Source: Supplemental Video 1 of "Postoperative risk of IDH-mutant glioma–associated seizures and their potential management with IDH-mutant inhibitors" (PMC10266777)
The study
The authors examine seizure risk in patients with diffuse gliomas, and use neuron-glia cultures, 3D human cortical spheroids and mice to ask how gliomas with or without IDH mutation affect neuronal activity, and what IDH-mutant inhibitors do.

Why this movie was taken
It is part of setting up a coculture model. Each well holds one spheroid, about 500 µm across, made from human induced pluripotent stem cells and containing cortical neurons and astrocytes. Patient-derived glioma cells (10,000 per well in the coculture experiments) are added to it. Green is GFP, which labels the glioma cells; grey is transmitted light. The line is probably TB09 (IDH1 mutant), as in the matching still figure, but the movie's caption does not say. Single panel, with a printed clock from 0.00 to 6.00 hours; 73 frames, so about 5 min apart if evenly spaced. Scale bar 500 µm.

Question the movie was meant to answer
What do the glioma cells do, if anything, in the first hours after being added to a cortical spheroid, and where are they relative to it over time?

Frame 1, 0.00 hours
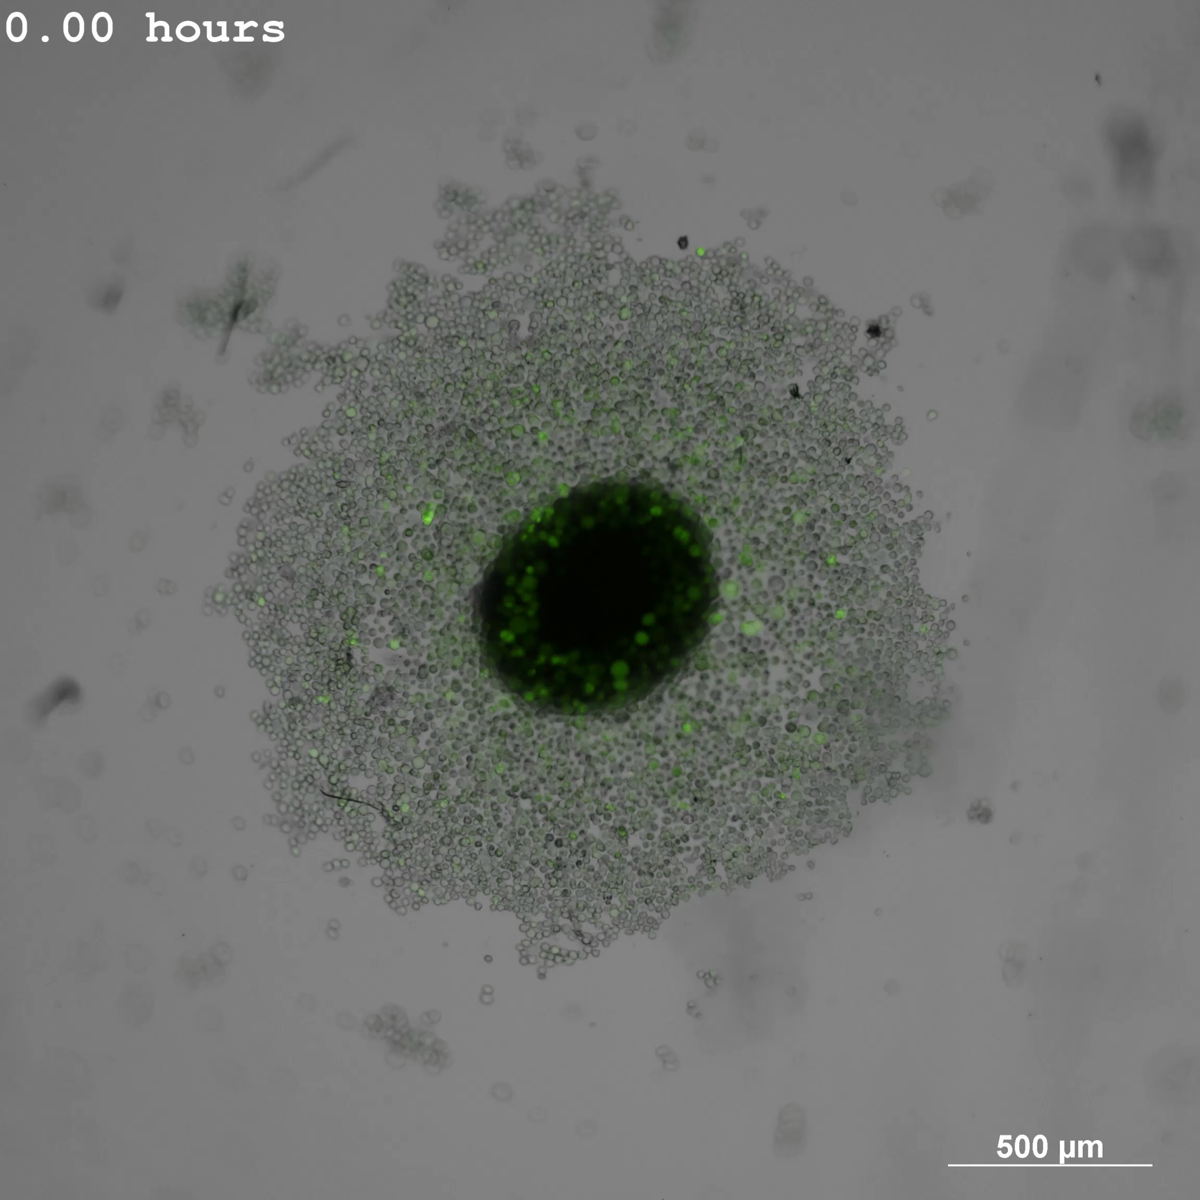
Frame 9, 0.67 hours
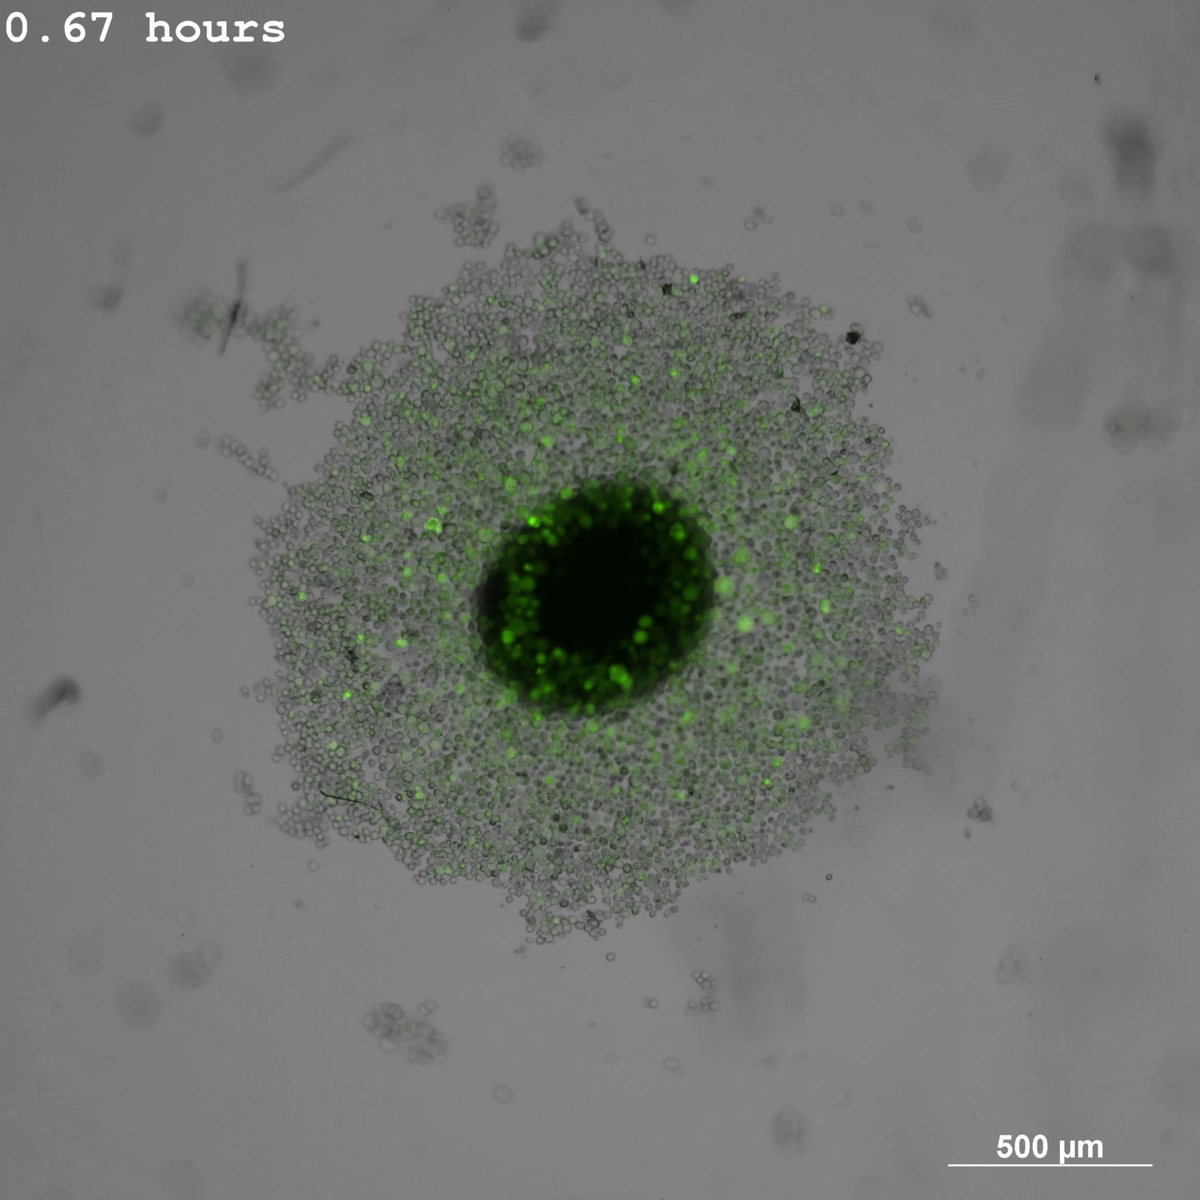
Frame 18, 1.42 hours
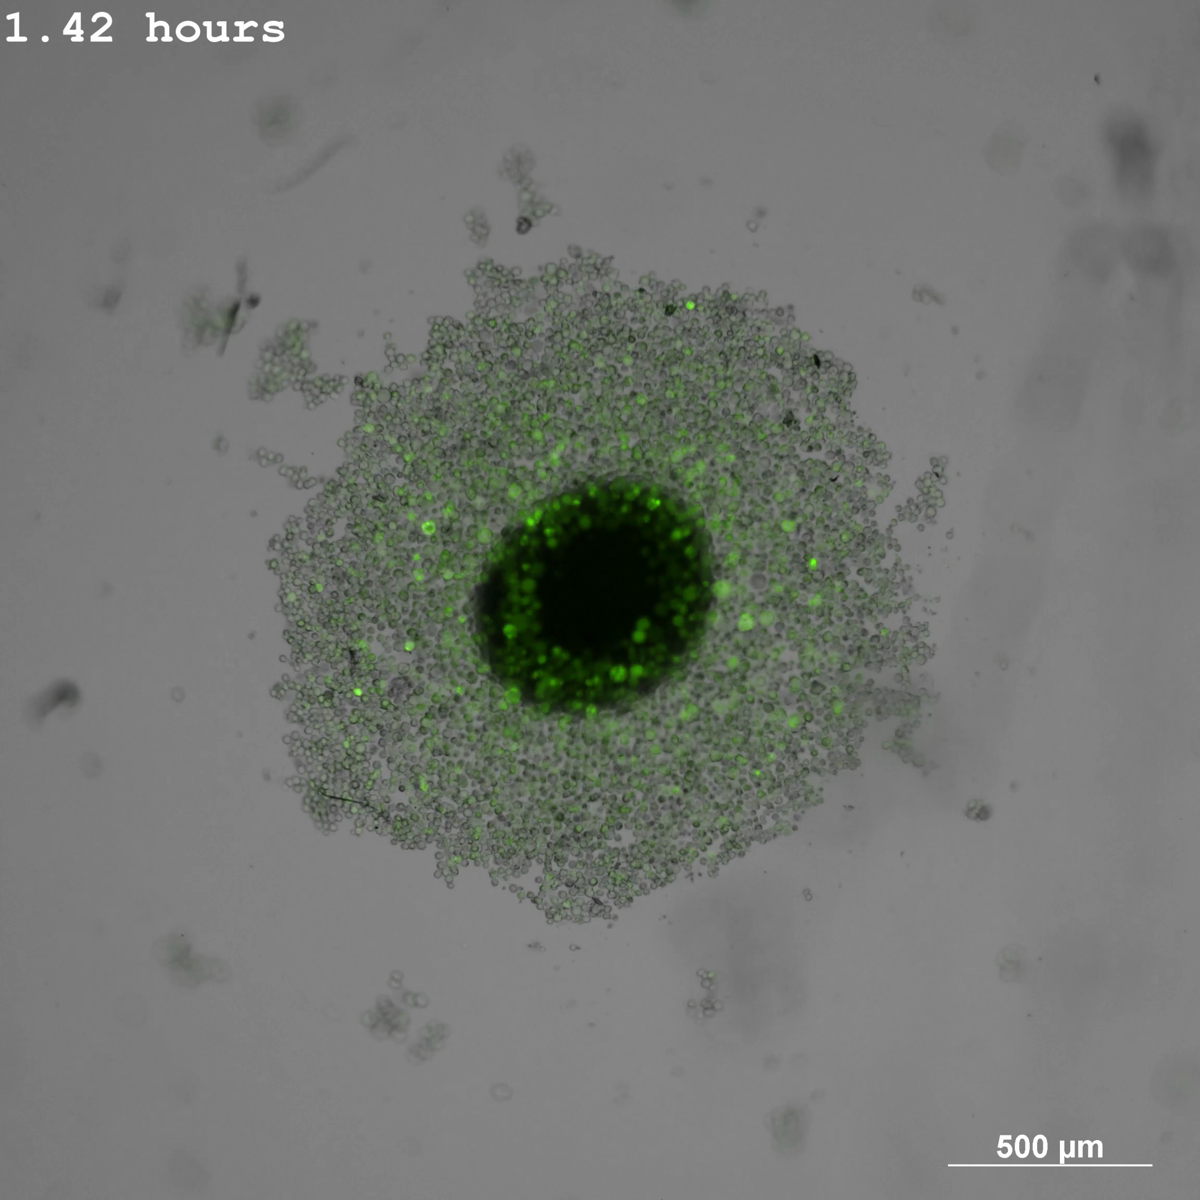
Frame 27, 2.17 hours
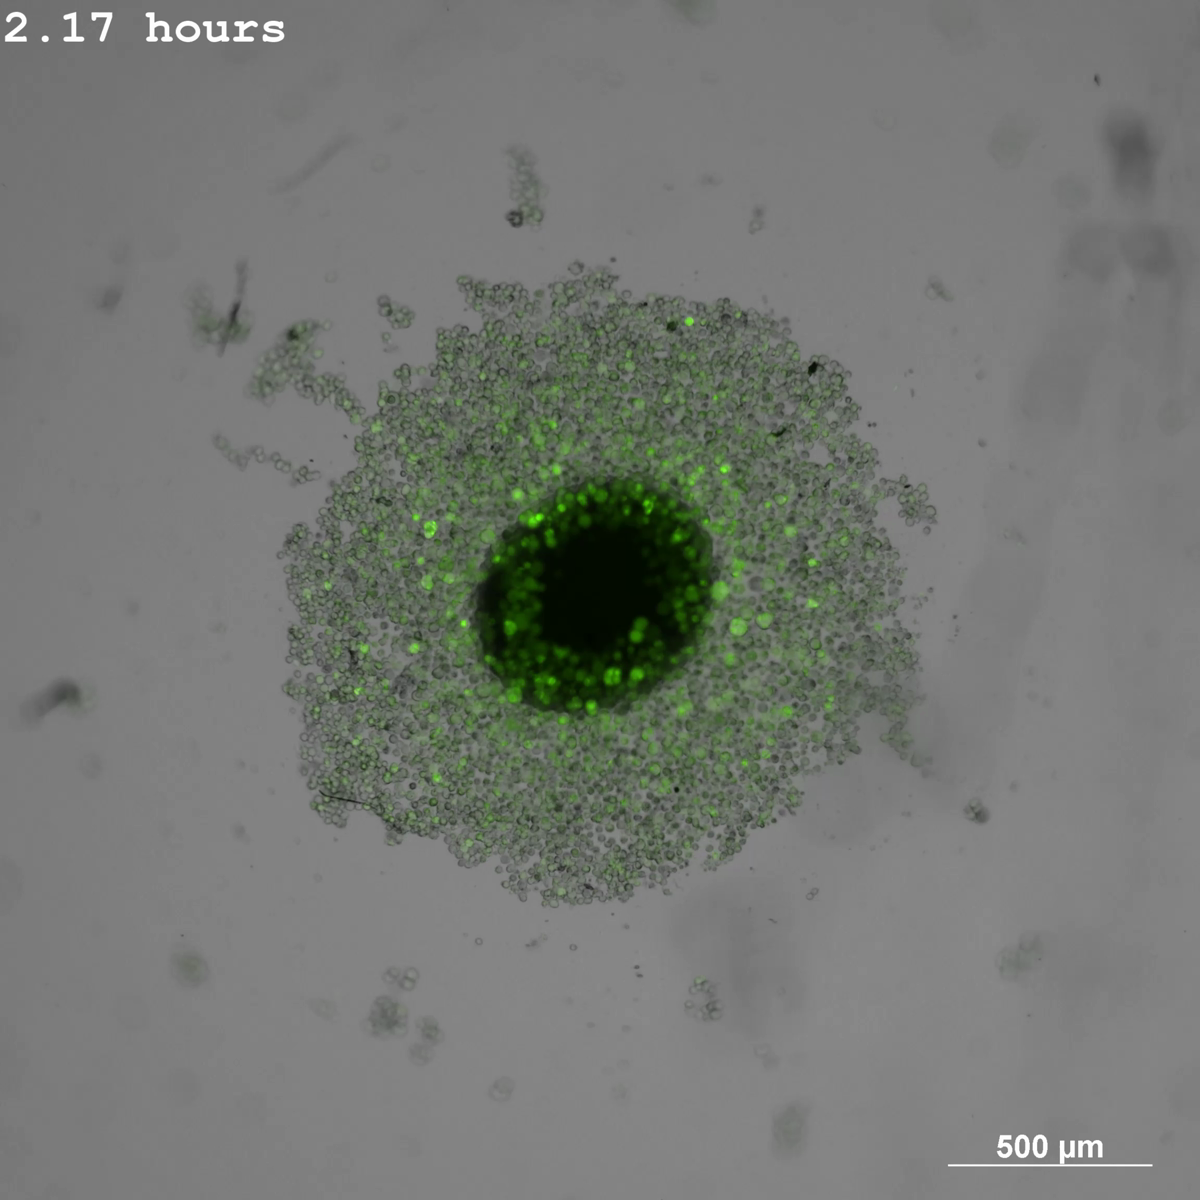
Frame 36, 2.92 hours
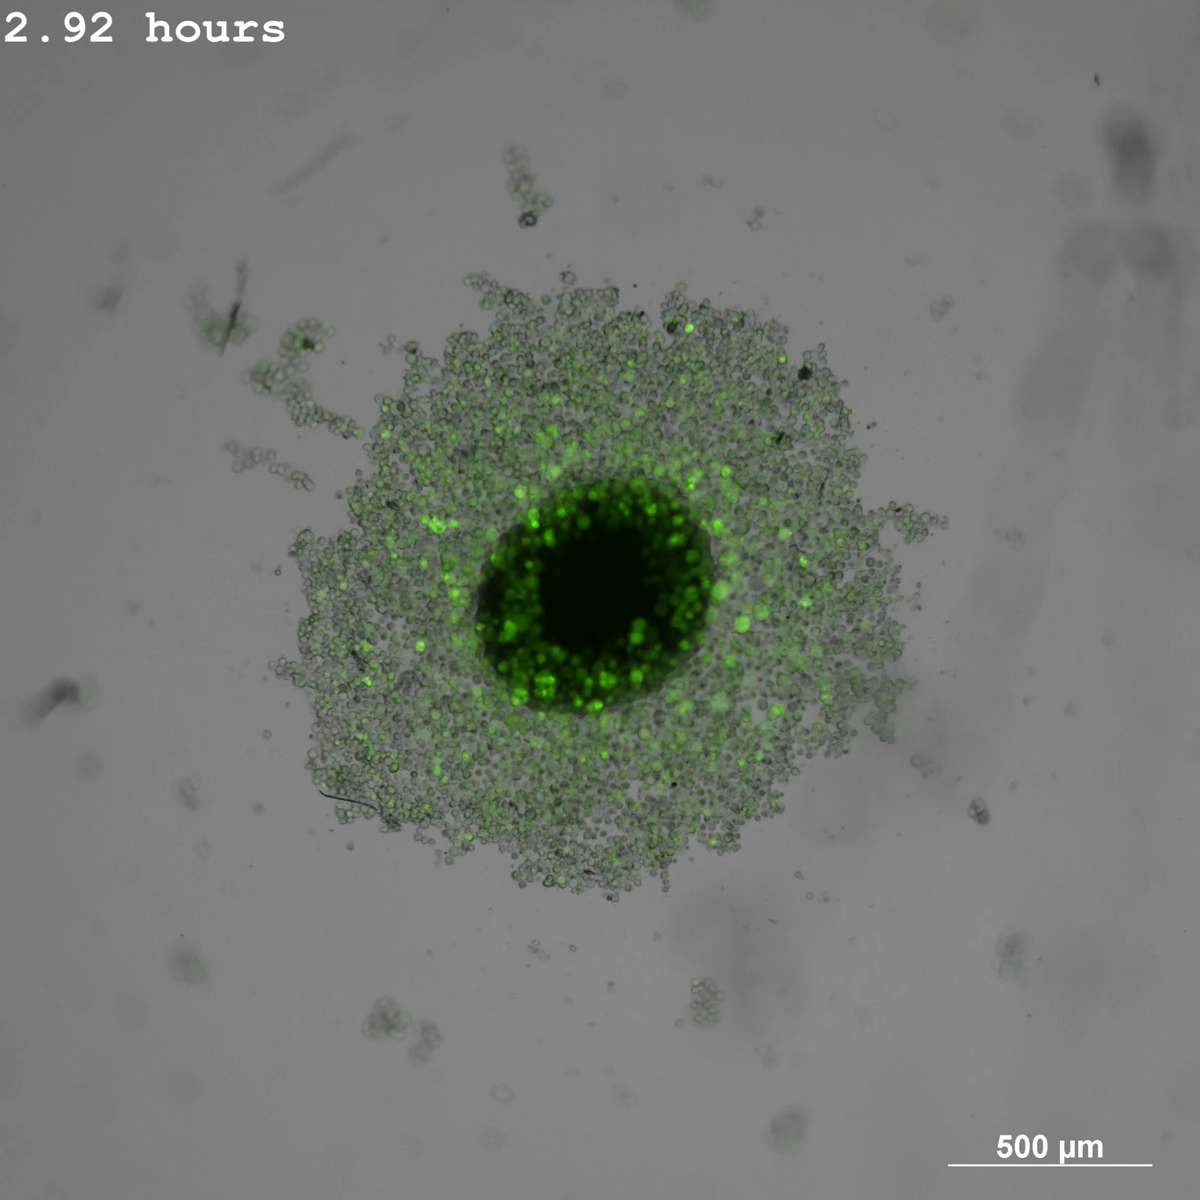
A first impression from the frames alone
The ring over the spheroid is already in place at time zero, eccentric, sharply bounded in places, and nearly fixed for six hours. Seen: GFP-positive cells cover the rim in the first frame. The ring is broader on the left and lower flanks than at the upper right, its left inner border looks abrupt, and that border hardly moves while the surrounding sheet contracts. Cells falling from above should not land beneath an overhang, so they rolled under before imaging, the spheroid came to rest on cells, or they lie on top and are seen only where tissue is thin. Inference: a sharp, fixed border with resolvable cells favours a wedge under the spheroid closed off by its contact patch. A purely optical ring would be expected to fade gradually inward. This decides whether the GFP over the spheroid says anything about attachment or invasion.

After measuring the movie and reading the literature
Green ring over spheroid predates the movie
In this one filmed spheroid, green tumor cells that seem to be inside the edge of the mini-brain are there in the first frame and mostly stay put for six hours, and their brightness suggests they lie on the camera-facing side rather than deep inside, though their depth was not measured.

A tumor cell seen over a mini-brain in a flat image may be inside it, on it or under it. This movie is cited as showing that glioma cells infiltrate cortical spheroids within hours. No depth information exists for it, and the other two movies show an EEG trace and a mouse, so everything here concerns one spheroid.

The first reader's observation holds. In frame 1 the ring is already brighter in GFP than the sheet around it (23.6 against 13.8). Its inner border averages 168 µm from the centre at the start and 172 µm at six hours, while the sheet loses 39% of its area. Of the deepest tracked ring spots, none of 14 in the first hour and none of 12 afterwards moved inward by more than 20 µm; in the outer sheet 212 of 217 did. The ring is not frozen: 10 of 69 ring spots moved inward that far after the first hour, and locally the border wanders by about a cell. A fixed threshold makes the core look 25% smaller, probably because all GFP brightens. The border is sharp at left, gradual at upper right, and the ring is lopsided.

The interpretation is partly supported. Ring spots are not dimmer than sheet spots at any of four times: in frame 2, 24 of 33 exceed the sheet median, although transmitted light is 12-44 times lower there. Sheet spots dimmed twelvefold would all vanish from this measurement. I infer that most visible ring cells lie on the objective side, beneath the overhang or on the lower flank. This assumes an inverted microscope, not found stated for this movie.

Several results cut the other way. The deepest spots outshine the sheet only in frame 2 and merely equal it later; there is weak inward dimming; the inner border follows the outline at the start, as light loss would also predict; ring spots are slightly blurrier. A rigid sphere would admit cells to 91-122 µm from the centre, not 168 µm, so a wedge closed by contact needs a flattened underside. Stuck cells and loose cells cannot be told apart. Cells hidden on top or deep inside are not excluded, and how cells got underneath is untested.

Fig. 4A and S12H show a dark core bordered by GFP without discussing it; the agarose control supports spheroid-specific gathering, not depth. The nearest paper already shows why bottom views need side views. This is a useful caution about one movie and not new biology. Optical stacks at 0 and 6 hours would settle it.

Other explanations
1. Cells on top or in a thin outer shell, ring set by light loss (about 20%). For: the border follows the outline at time zero (rho 0.50), gradual upper-right border, weak inward dimming later. Against: ring spots not dimmer than sheet at any of 4 times; sharp left border. An upright microscope would revive it. Hidden cells on top or deep inside are not excluded.
2. Shallow true invasion before or during imaging (about 10%, overlaps 1). For: authors' claim; 14 of 157 near-edge tracks end inside the outline, 7 by over 12 µm, deepest 63 µm; 10 of 69 ring spots move inward over 20 µm. Against: no mean advance of the border. Crossing in projection is not entry.
3. Stuck to the lower flank, not loose on the floor (about half of the best explanation). Spheroid drift is 1-3 px and ring spots' median displacement 0 px, mean dx -1.4 px: cannot be told apart.
4. Drift, bleaching, spliced frames or display (under 5%): checks.

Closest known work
Nearest: PMC11820107 (opened): side-view imaging of spheroids on an inverted microscope, relating dark core to thickness, with added NK-92 cells aggregating on and enveloping the spheroid. Same: a bottom view alone does not give cell height; added cells collect round a spheroid. Left as new: a time-zero, nearly fixed GFP ring with a dark centre over a neural spheroid, n=1, read against an infiltration claim.
PMC7907228 (opened): scattering limits imaging to outer spheroid layers.
PMC10033518 (opened): GBM and cortical spheroids merge in 48 h, with some invasive protrusions; no suspended cells.
PMC10061278 (opened): cleared GLICO; few migrating cells at day 30; U87 spheroid, so not directly comparable.
PMC11887666 (opened): assembloids, cleared whole mounts.
PMC12789424 (opened): GBM infiltration of iPSC neural spheroids counted on maximum projections of 20 µm stacks.
PMC9119453: abstract only.
No paper found with this ring; searches cover titles and abstracts only.

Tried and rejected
- Fixed-offset dark area (-25%) as inward advance: not supported by the half-maximum border.
- Red channel as transmitted light: it carries GFP; blue used.
- Ring spots moving with spheroid or floor: drift too small.
- Rigid-sphere wedge: underpredicts the dark radius.
- Border shape as a test of light loss against contact: both predict a border following the outline; not decisive.
- 'Ring spots always brighter, at every depth': dropped, true for the deepest only in frame 2.
- A check failed on a library argument; redone in a check.

